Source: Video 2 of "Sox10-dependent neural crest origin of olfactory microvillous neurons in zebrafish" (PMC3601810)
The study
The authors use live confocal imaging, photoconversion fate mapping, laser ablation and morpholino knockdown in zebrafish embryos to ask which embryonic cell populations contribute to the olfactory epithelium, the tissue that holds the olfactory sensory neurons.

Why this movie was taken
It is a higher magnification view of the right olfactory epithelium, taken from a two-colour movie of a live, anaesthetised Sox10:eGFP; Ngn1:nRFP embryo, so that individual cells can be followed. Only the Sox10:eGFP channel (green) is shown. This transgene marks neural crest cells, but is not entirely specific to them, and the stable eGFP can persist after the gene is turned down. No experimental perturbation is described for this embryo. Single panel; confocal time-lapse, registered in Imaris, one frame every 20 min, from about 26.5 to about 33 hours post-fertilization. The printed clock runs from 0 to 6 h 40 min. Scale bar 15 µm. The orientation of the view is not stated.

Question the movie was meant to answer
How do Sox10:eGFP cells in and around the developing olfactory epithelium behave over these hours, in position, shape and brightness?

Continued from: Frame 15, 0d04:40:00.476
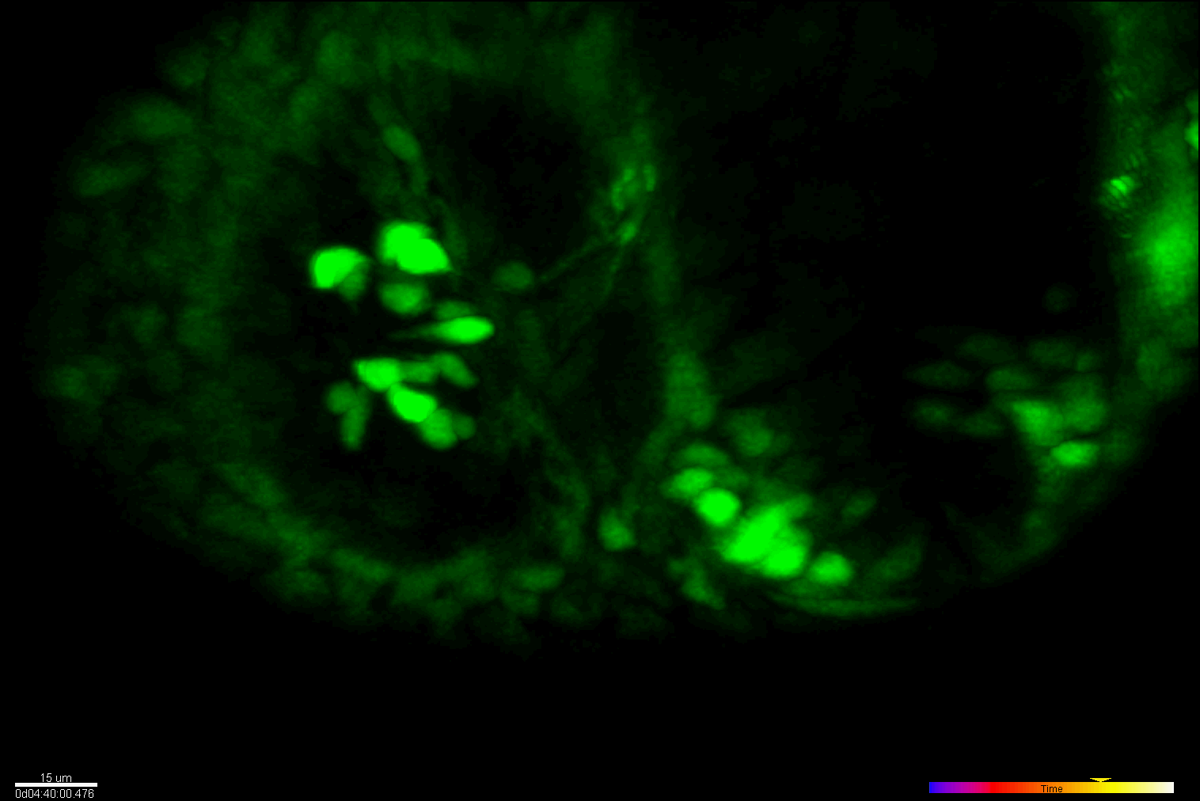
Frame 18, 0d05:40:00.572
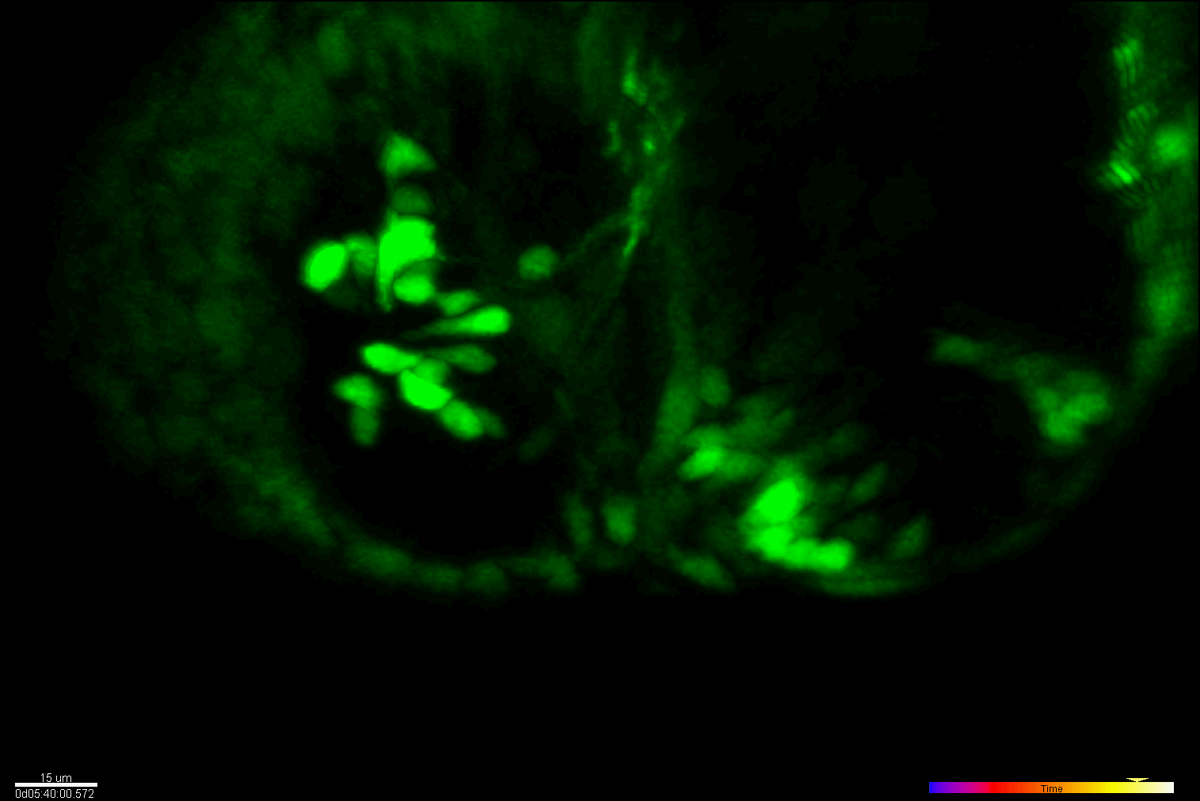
The bright Sox10:eGFP cells inside the olfactory epithelium now look more like young sensory neurons. In the fused-looking pair, whose members can't be separated, the body lengthens from 5 h 20 min and sends a narrow process past a dimmer neighbour toward the group's interior, while a fine tail leaves toward the brain. That bipolar form suits an olfactory neuron with a dendrite and a nascent axon. The teardrop cell also reaches about 16 µm, and the bright cell opposite, which tapered outward earlier, now tapers inward, so the thin ends converge more clearly, probably on the future apical surface.

A labelled oval cell at the epithelium's margin, beyond the pair, roughly doubles in brightness over the hour, becomes angular, and moves about 4–5 µm closer to the group. The group itself does not shift that way, so this is the best candidate so far for a Sox10:eGFP cell moving inward from the margin. In the two-colour companion movie it shows little Ngn1:nRFP, unlike the bright residents. Its earlier position, inside or outside the margin, cannot be traced securely.

The strand's candidate parent brightens, tapers briefly toward the strand, then rounds up in place; a continuous link remains unresolved. Beside the forebrain, cells of the near cluster appear more slender and aligned, perhaps neuroepithelial cells or neurons rather than migrating crest.

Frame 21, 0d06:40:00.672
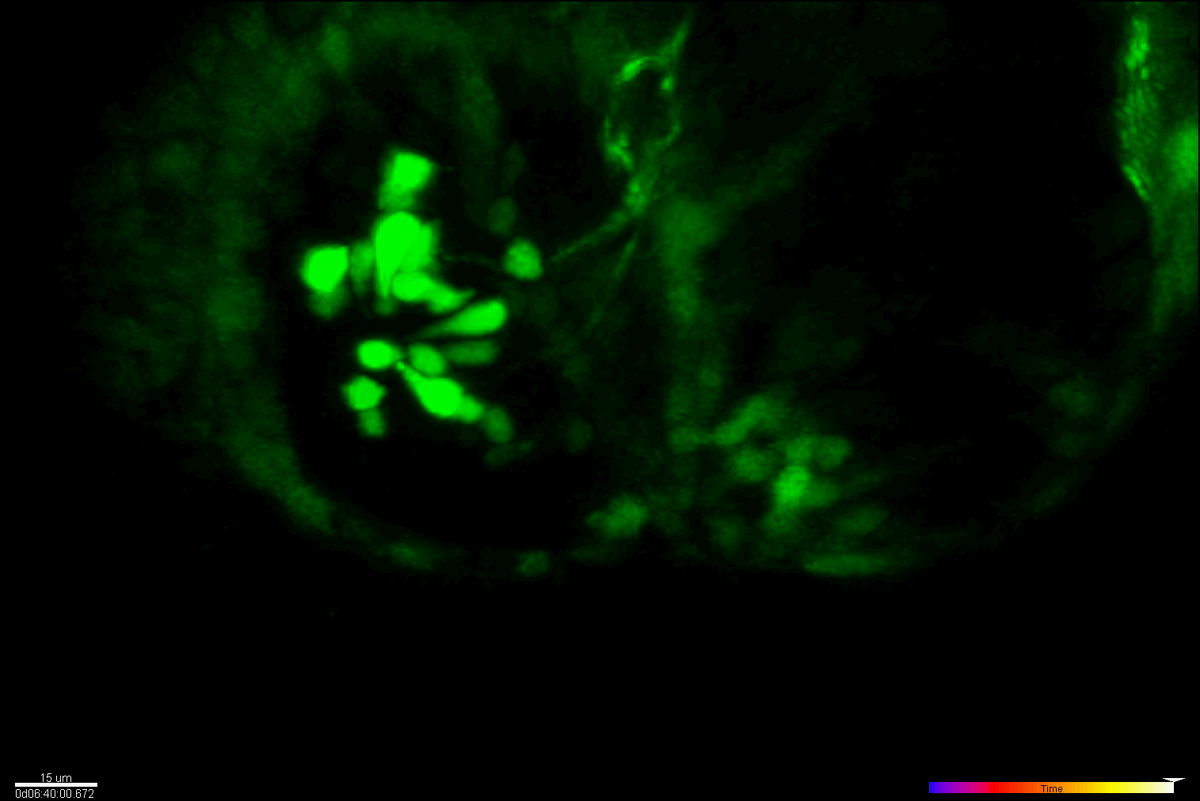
The bright Sox10:eGFP cells inside the olfactory epithelium end the movie as a rosette of probable young sensory neurons. In the fused-looking pair, a boundary now sets off a teardrop cell about 17 µm long, and a bright cell on the opposite side sharpens to a fine tip, so narrow ends meet near one centre, probably where dendrites reach the apical surface. A teardrop shape is typical of microvillous sensory neurons (PMC3608243), and in the two-colour companion movie most of these cells also carry Ngn1:nRFP, which supports neuronal identity.

The cell at the margin moves about 4 µm closer to the rosette, brightens to the level of the residents and meets a dimmer cell beside the pair. It still shows little Ngn1:nRFP, as expected of a later recruit that has not yet differentiated, though this is only one cell.

The tail leaving the pair persists and by the end reaches the rounded cell, beyond which the strand runs on more distinctly to the brain border. That rounded cell may therefore simply lie along an axon from the pair, though overlap in depth could create this apparent link. The strand ends at a labelled loop, either branching axons or crest processes around a vessel or other structure.

Both forebrain clusters fade from 6 h 20 min, the far one almost completely, probably as they leave the imaged depth. Residents brighten and polarize in place, one cell shifts inward from the margin, and none is seen to cross from the surround, so origin remains unsettled.

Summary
The olfactory epithelium forms from a placode whose neurons extend dendrites to its apical surface and axons to the forebrain; crest cells surround it. Here the epithelium is the darker, eGFP-poor ball, ringed by dim Sox10:eGFP cells, and at first it holds only a few modestly labelled cells. By 1 h 40 min several of these residents have accumulated Sox10:eGFP, and more brighten later. Their early shapes are labile: one cell forks at about 2 h 20 min and rounds up by 3 h. From 3 h 40 min several become teardrop-shaped, and by 6 h 40 min roughly a dozen labelled cells form a rosette with many thin ends facing a common centre, probably the apical surface. The cells drift with the tissue and slide locally but stay grouped. From about 5 h, one cell at the epithelium's margin brightens and moves some 9 µm toward them. A thin strand, probably axons or crest processes, is visible from about 2 h 20 min across the gap to the brain border. Outside, labelled cells make short excursions, spread or elongate. The far forebrain-edge cluster fades from about 4 h 20 min and the near one from 6 h 20 min, probably by leaving the imaged depth. The dim surround also fades, which heightens the rosette's contrast.

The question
The movie answers partly. Position: most cells inside the epithelium keep their neighbourhood, rearranging by only a few micrometres; one cell moves inward from the margin between 5 h and 6 h 40 min, but none is seen to cross from the surround. Brightness: residents rise strongly, the earliest doubling or more between 0 h and 1 h 40 min while the surround stays steady, with further cells brightening by 3 h 40 min and 6 h 40 min. Shape: rounded or oval cells become tapered at 3 h 40 min and 4 h 40 min, and form the rosette at 6 h 40 min, consistent with sensory neuron differentiation; Ngn1:nRFP in most of them in the two-colour companion movie supports this. Origin is not answered, since earlier dim entry cannot be excluded. Other work disagrees: photoconversion and ablation were reported to show crest-derived microvillous neurons (PMC3608243), whereas backtracking of Sox10:eGFP cells from 36 to 12 hpf placed them in preplacodal ectoderm (PMC5749950). Changes in imaged depth blur some late brightness changes.

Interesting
First, the strand forks near a labelled loop at the brain border, and a rounded cell sits along it by 6 h 40 min. It could be an axon path, or crest processes around a vessel. In younger zebrafish placodes, the first axons lengthen as cell bodies move away from tips anchored at the brain (PMC5561127), so the cell need not be migrating along the strand. The strand is certain; its identity is not. Label single cells, add axon and vessel markers, and image in three dimensions.

Second, cells brighten one after another, not together, and the late margin cell is bright in Sox10:eGFP but low in Ngn1:nRFP. Recruitment and differentiation may be staggered. I am confident the rise is real for the earliest cells, less so that the margin cell came from outside. Photoconvert single cells and follow a short-lived Sox10 reporter alongside neuronal markers.

Third, the once-forked cell extended and retracted limbs before joining the pair from which a bipolar form emerged, and another cell tapered outward at 4 h 40 min before tapering inward by 5 h 40 min. Young neurons may explore before fixing an axis. The retraction is clear, but the forked cell's later fate is not, since the pair's members could not be separated. Mosaic membrane labelling with an apical marker at 2-minute intervals would test it.

